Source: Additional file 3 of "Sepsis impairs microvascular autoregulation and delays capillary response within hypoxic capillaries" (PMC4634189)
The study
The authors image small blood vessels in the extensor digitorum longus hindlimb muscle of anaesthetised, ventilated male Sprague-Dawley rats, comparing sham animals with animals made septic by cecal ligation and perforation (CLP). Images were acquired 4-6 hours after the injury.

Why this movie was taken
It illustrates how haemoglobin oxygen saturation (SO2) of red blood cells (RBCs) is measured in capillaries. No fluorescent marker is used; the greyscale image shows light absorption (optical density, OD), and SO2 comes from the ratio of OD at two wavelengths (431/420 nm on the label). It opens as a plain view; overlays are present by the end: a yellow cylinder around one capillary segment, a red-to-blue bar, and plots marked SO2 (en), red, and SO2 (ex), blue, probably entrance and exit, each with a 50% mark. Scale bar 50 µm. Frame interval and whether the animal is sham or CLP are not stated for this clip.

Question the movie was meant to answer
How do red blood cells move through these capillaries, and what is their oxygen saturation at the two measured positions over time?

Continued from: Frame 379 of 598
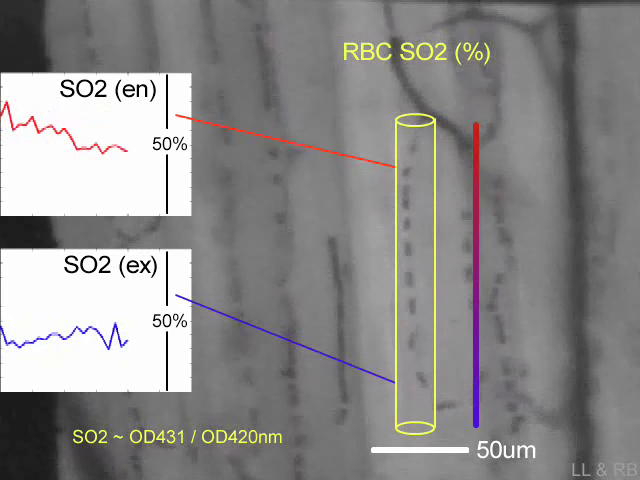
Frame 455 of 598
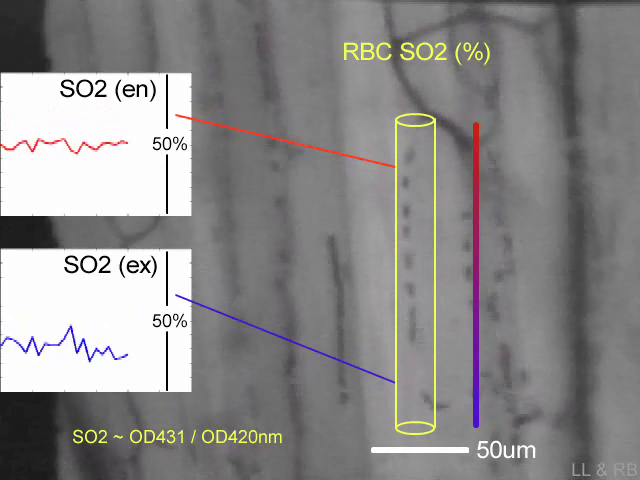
RBCs keep moving slowly through the measured capillary, at about 3 µm per frame, and those leaving carry less oxygen. On the assumed 0-100% axis, entrance SO2 dips near 42%, then settles around 50%. Exit SO2 fluctuates, peaks briefly near 46%, then drops to about 26%, so the difference regrows from about 10 to 25 points. Two short slowdowns, near frames 391-397 and 438-441, lengthen transit, which gives each cell more time to unload. The exit trace is noisy and a plasma gap sits just upstream of the exit, so higher fibre consumption is not established.

RBCs still pass singly or in short files, and the far cross-branch fills, breaks up, refills and ends with only a few cells at the turn. The neighbouring capillary's row stays almost stopped until about frame 414, then creeps downstream. Dark RBC clusters repeatedly bridge to the wide vessel, strengthening the collecting-venule reading, and cells also turn down the limb below the junction again.

The isolated column reverses. Its lowest RBC creeps on until it turns the corner below the column, reaching its farthest point around frame 413, and within a few frames the cell and the column's lower end slip back nearly to where they started. The upper end stays fixed, probably where the capillary leaves focus. Flow there oscillates with almost no net delivery. The cells beside the bar remain fixed.

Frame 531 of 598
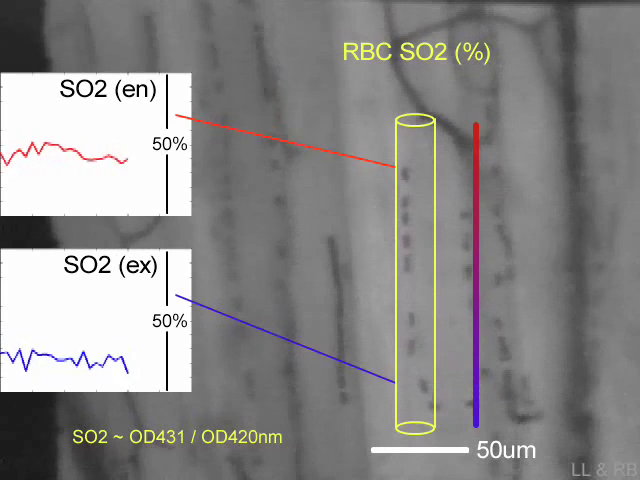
The RBCs in the measured capillary slow almost to a halt and carry less oxygen at both positions, so the fibres along its far end probably draw on a smaller oxygen reserve. Their speed falls from about 2.5 µm per frame to below 0.6 around frames 508-514, then only partly recovers, while spacing stays near 60-65 cells per mm. On the assumed 0-100% axis, entrance SO2 dips to about 35%, recovers to 51%, then slides to 40%. Exit SO2 peaks briefly near 36%, then mostly stays between 20% and 30%, dipping near 15% and ending near 13%. The final drop is about 27 points, close to the previous 25, but the last exit reading may be noise. Slower passage gives fibres upstream and along the segment longer to take oxygen from each cell, which probably explains the low values at both positions; higher demand need not be invoked.

RBCs still travel singly or in short files. The far cross-branch refills with one thin row, then carries only isolated cells; a wide plasma gap now lies mid-segment. The neighbouring capillary creeps until about frame 512 and then stops, and no RBC bridge to the wide vessel is clear at the end, so both capillaries falter together. The isolated column and the cells beside the bar remain fixed.

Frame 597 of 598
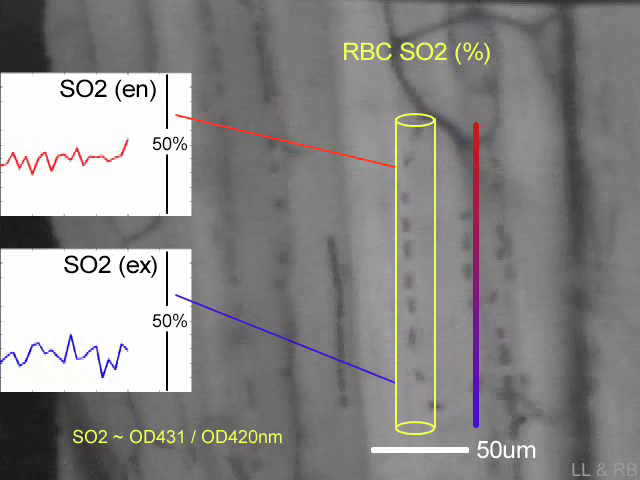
The RBCs in the measured capillary partly recover speed and regain some oxygen at both positions, so the depletion in my last note was partly temporary. They quicken to about 3 µm per frame around frames 548-555, slow to about 1 near frame 589, then pick up again, remaining well below the early 5 µm. On the assumed 0-100% axis, entrance SO2 swings between about 29% and 47%, settles near 41%, and ends near 54%. Exit SO2 rebounds from 13%, varies mostly between 20% and 35%, peaks near 40%, dips to 10%, and ends near 29%. Cells therefore still release oxygen along the segment, but the final 25-point drop depends on one late entrance rise; it averages nearer 14 points over the interval.

The wide plasma gap passes downstream, leaving few cells near the exit, before a more evenly spaced file follows. The far cross-branch carries only short groups. RBC clusters again bridge to the wide vessel, supporting a collecting venule, while the neighbouring capillary stays stopped apart from one short step near frames 580-587. The cross-branch probably keeps its lower end supplied. The isolated column and cells beside the bar remain in place, so likely stalls persist beside flow to the end.

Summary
Skeletal muscle fibres receive oxygen from single-file RBCs in parallel, cross-linked capillaries. A vessel rising from deeper tissue feeds the measured capillary as a side branch; its RBCs leave through a cross-branch to a neighbouring capillary and a wide vessel, probably a collecting venule. Plasma gaps formed at the entrance travel through and cause brief lulls in outflow (frames 69-75), so oxygen arrives in pulses.

The main change is that RBCs slow down. They nearly pause at frames 14-20, run at about 5 µm per frame with slow bouts at 96-137, slow after frame 340 to about 3, and almost stop at 508-514 before partly recovering. Spacing stays near 65 cells per mm from frame 151 to 531, so RBC supply falls about fourfold by frames 493-531. SO2 falls with speed at both positions: on an assumed 0-100% axis, average entrance/exit SO2 is about 64/41% over frames 227-303, 49/32% over 379-455, 44/24% over 455-531 and 40/26% over 531-597.

Flow differs between vessels. The neighbouring capillary stands still until frame 51, flows, stops at 138-187, flows again, and is mostly stopped or creeping after 313. Cells beside the bar keep their positions. An isolated RBC column creeps forward from frame 365 and slips back after 413.

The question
RBCs flow from SO2 (en) to SO2 (ex) singly or in short files, then turn into the cross-branch. Entrance SO2 mostly lies between about 40 and 70%, and exit SO2 mostly between 20 and 48%, with brief excursions beyond both ranges. The drop between them averages 14-22 points across the later intervals (frames 151-597), with momentary values of roughly 10-30.

The companion clip is the same recording and plots velocity in µm/s. Matching it to cell displacement gives about 30 frames per second, so this clip lasts about 20 s and cells slow from roughly 160 to 40 µm/s on average, and lower at the near-stop. The movie therefore answers direction, spacing, speed and the entrance-exit difference well. Percentages still depend on an assumed axis, brief extremes may be noise, and early plots are enlarging. Without a known group or comparison, nothing here identifies an effect of sepsis.

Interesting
1. SO2 at both positions tracks RBC speed (correlation nearly 0.9 over frames 140-585, largely one shared slow decline), yet the drop along the segment does not grow when transit lengthens. Slow cells thus arrive already depleted, and with about a fourfold lower supply and a similar drop, this segment would release about a quarter as much oxygen. I am confident in the slowing, less so in cause: fibres may be drawing on other vessels, or oxygen gradients may have fallen. The entrance rise at frames 227-303 came without a speed change, so source blood also varies. Simultaneous SO2 and velocity in the feeding vessel and several capillaries would test this.

2. The isolated column reverses and cells beside the bar stay fixed while nearby cells flow. A column that can move both ways is not rigidly plugged; it probably lacks a driving pressure difference. Stopped and reversing flow is described in a rat peritonitis model (PMC9012880), but the group is unknown here. Labelling plasma, leukocytes and platelets would test for plugs; measuring SO2 in these cells would show whether they are depleted.

3. The neighbouring capillary starts and stops abruptly, and the limb below its junction runs down, then up (around frames 175-280), then down again (after 380). Pressures at this junction are probably nearly balanced, so small changes redirect outflow. This is tentative. Tracking RBC flux on every limb, or briefly occluding the cross-branch, would test it.

